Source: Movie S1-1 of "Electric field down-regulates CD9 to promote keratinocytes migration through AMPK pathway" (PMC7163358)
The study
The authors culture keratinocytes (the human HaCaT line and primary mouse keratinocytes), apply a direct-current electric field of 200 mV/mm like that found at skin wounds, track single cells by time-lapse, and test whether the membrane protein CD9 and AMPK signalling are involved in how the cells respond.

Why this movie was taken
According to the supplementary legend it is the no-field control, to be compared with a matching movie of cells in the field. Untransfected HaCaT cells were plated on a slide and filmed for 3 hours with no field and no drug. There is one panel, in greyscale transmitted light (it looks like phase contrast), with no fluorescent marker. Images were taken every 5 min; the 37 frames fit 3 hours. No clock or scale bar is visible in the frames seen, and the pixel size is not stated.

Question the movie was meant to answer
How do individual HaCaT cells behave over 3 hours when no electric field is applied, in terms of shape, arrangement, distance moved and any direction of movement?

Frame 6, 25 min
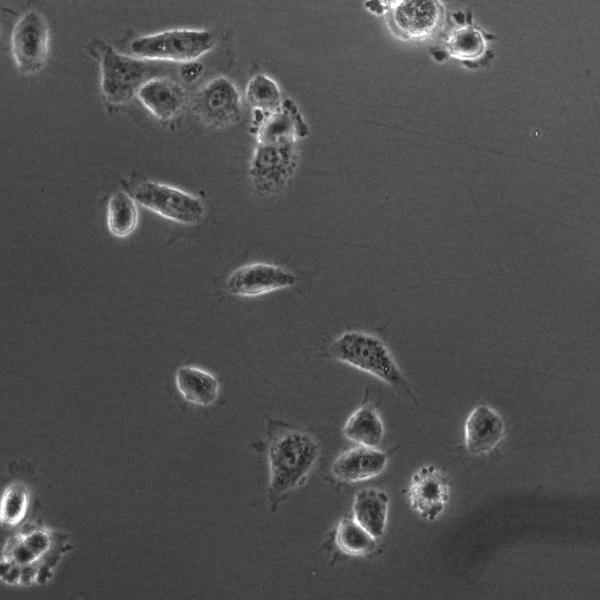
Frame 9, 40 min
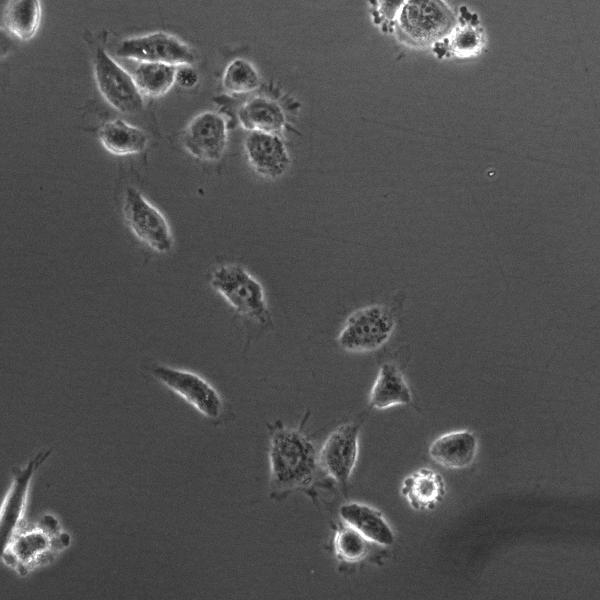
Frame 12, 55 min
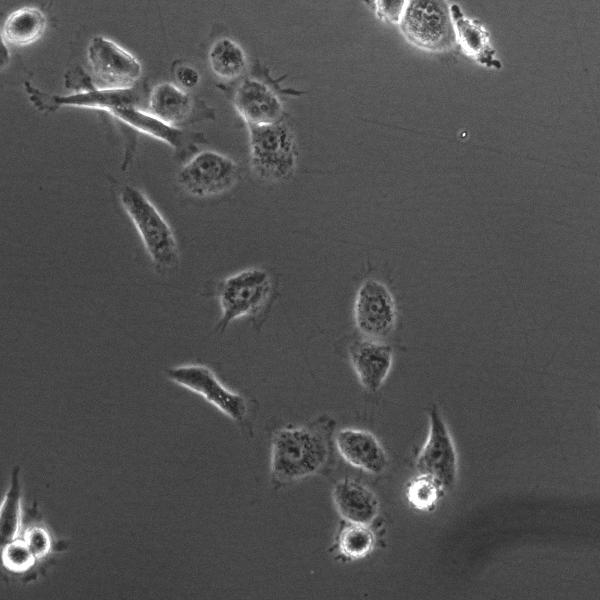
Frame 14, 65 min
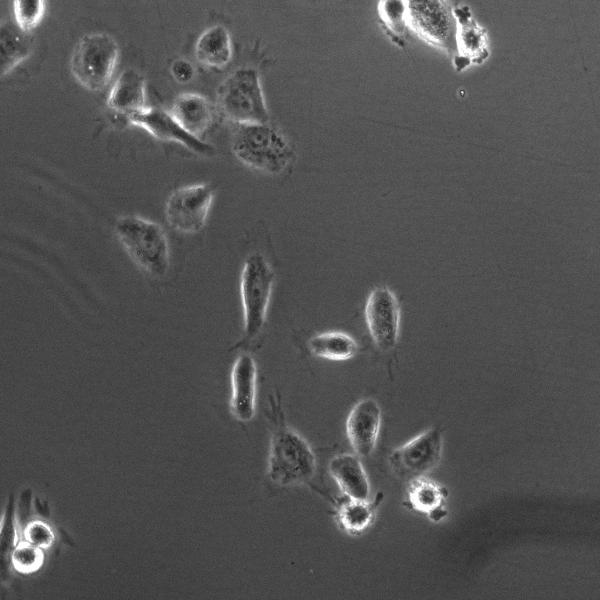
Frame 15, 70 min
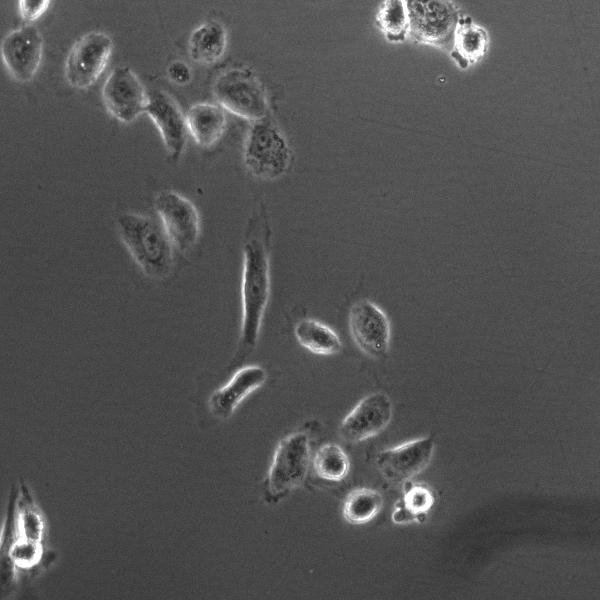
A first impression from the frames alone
One keratinocyte makes a round trip: about an hour out, a turn among other cells, and about an hour back along a similar route. Followed through the sheets, this cell moves steadily toward the spread cell from 25 to about 85-90 min, roughly two to three of its own lengths. It lies between the spindle and the spread cell's group until about 105 min. It then moves back at a similar pace, veil first with a trailing process, and ends close to its 25 min position (seen). Its net displacement is therefore near zero although both legs are persistent. The notes recorded only the return leg, and a net-distance or directedness score would class the cell as non-migratory. The turn coincides with crowding, so contact inhibition is one explanation. Keratinocytes are known to deposit laminin-332-rich matrix, and other epithelial cells have been reported to re-use their own tracks, so guidance by its own footprint is a second possibility (inference). Free space on the outer side is a third.

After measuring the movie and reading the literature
A skin cell walks out and back
With no electric field, one skin cell crawled for over an hour into a crowd of neighbours, turned while touching them and crawled back near to where it had been; the trip is real, but what made it turn and whether it followed its own trail remain untested.

What could not be tested comes first: nothing in these movies separates cause from coincidence for the turn, and no stain shows what the cell left on the slide. The contact test I could run went against contact as a general rule.

What is seen is solid. One keratinocyte, of five that I tracked, crawls left past a round blebbing cell, enters a knot of neighbours, turns and crawls back. From 25 to 90 min it covers 135 px almost straight; from 105 to 180 min it returns 137 px, ending 19 px from its 25 min position after a path of 326 px. At high zoom the cells in the knot stay distinct, so the feared swap did not happen. Drift is far too small to matter.

The turn falls in the period when the cell is wedged between the spindle and the upper cell. At 100-105 min its only free gap is a narrow one up-left; at 110 min a 62 degree gap opens on the right and it leaves that way. That fits crowding followed by escape. But a gap of equal width was open up-left at the same moment, the same cell touched the round cell twice without reversing, and of the three tracked cells that turned sharply only this one was flagged as in contact. One neighbour plainly turned without touching anyone. I put contact as the cause of this turn at about even odds, with a spontaneous turn close behind.

The footprint idea fares worse. Return positions lie 12 px on average from the outward leg. Simulated cells leaving into the same open sector do as well in 15% of cases, and 17% when they must end in the same place. Counting the first 25 minutes as trail tightens the match (1.5% and 6.7%), but that choice was made afterwards. In the no-field Ad-CD9 movie one cell makes a comparable loop without retracing. The field movies were only viewed, not tracked.

The paper already states that cells without a field stay near their start, and plots path speed at about twice displacement speed. Only net distance and cosθ would hide this cell. Back-and-forth over visited ground is published for MDCK and Caco2 cells with the conditioned-surface control missing here. A published method paper warns that direction changes happen by chance, so a contact effect needs many collisions.

This is a real but single and ordinary event. Many tracked collisions, and a laminin stain or pre-conditioned dishes, would be needed to go further.

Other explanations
1) Ordinary persistent walk with spontaneous turns, contact incidental: 0.40. For: B turns without contact and C makes an 86 px out-and-back. Against: in walks built from this cell's own steps and turns, any loop this large arises in 0.6% of 36-step tracks, and in the reader's window 0.05%; but the event was picked by eye, and the step statistics come from one cell.
2) Guidance by its own deposited footprint: 0.12. For: with f1-5 counted as trail, free-sector walks match this well in 1.5% of cases, 6.7% with endpoint also fixed. Against: with the reader's own outward leg (f6-20) 15% and 17%, 25% for unrestricted walks with matched endpoint; the f1-20 reference was an after-the-fact choice; the S3-1 loop did not retrace. No residue seen in phase contrast, which cannot show a protein film. The needed tests (laminin-332 stain, pre-conditioned dish) cannot be run here.
3) Identity swap: 0.02.
4) Stage drift or stray field: 0.01; neighbours move in different directions at the same time.

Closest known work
Nearest, PMC8257581 (opened): single MDCK and Caco2 cells on fibronectin patterns run back and forth over visited ground, reverse at its edge, and leave fibronectin and laminin footprints; RPE1 only in a subset; conditioned surfaces reduce the oscillations. Same: out-and-back over visited ground. Differs: here one loop of one keratinocyte on an unpatterned slide, the turn is in a crowd, no conditioned control. PMC3773336 (opened): contact inhibition of locomotion; says speed and direction also vary by chance, so turns must be shown to be tied to collisions, and that in 2D cells do not separate at once and can rotate in contact. Same type of event; the required collision statistics are missing here. PMC4552721 (abstract only): repolarisation away from contact appears with loss of E-cadherin, so less expected of epithelial cells. PMC3341393 (abstract only): deposited laminin-332 matrix gives tight adhesion and suppresses migration. PMC8657402 (abstract only): keratinocyte migration trails are rich in laminin-332. PMC6324209 (abstract only): persistent random walk describes 2D migration. Left as new: only one more example, in a HaCaT cell on a plain slide.

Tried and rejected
Automatic segmentation merged and split touching cells, so no population reversal rate; A-D are interpolated between hand-keyed frames. Contact-versus-turn test: against contact as a general cause, but underpowered, with a 55 px centroid rule that misses contacts of elongated cells. The first coarse ray casting was clipped by the cell's own outline and is replaced by hand-read gaps, which show the right side was one of four gaps at f23, not the only exit. Trail search in median images found nothing and is not evidence against a protein film. Identity swap and drift tested and rejected.

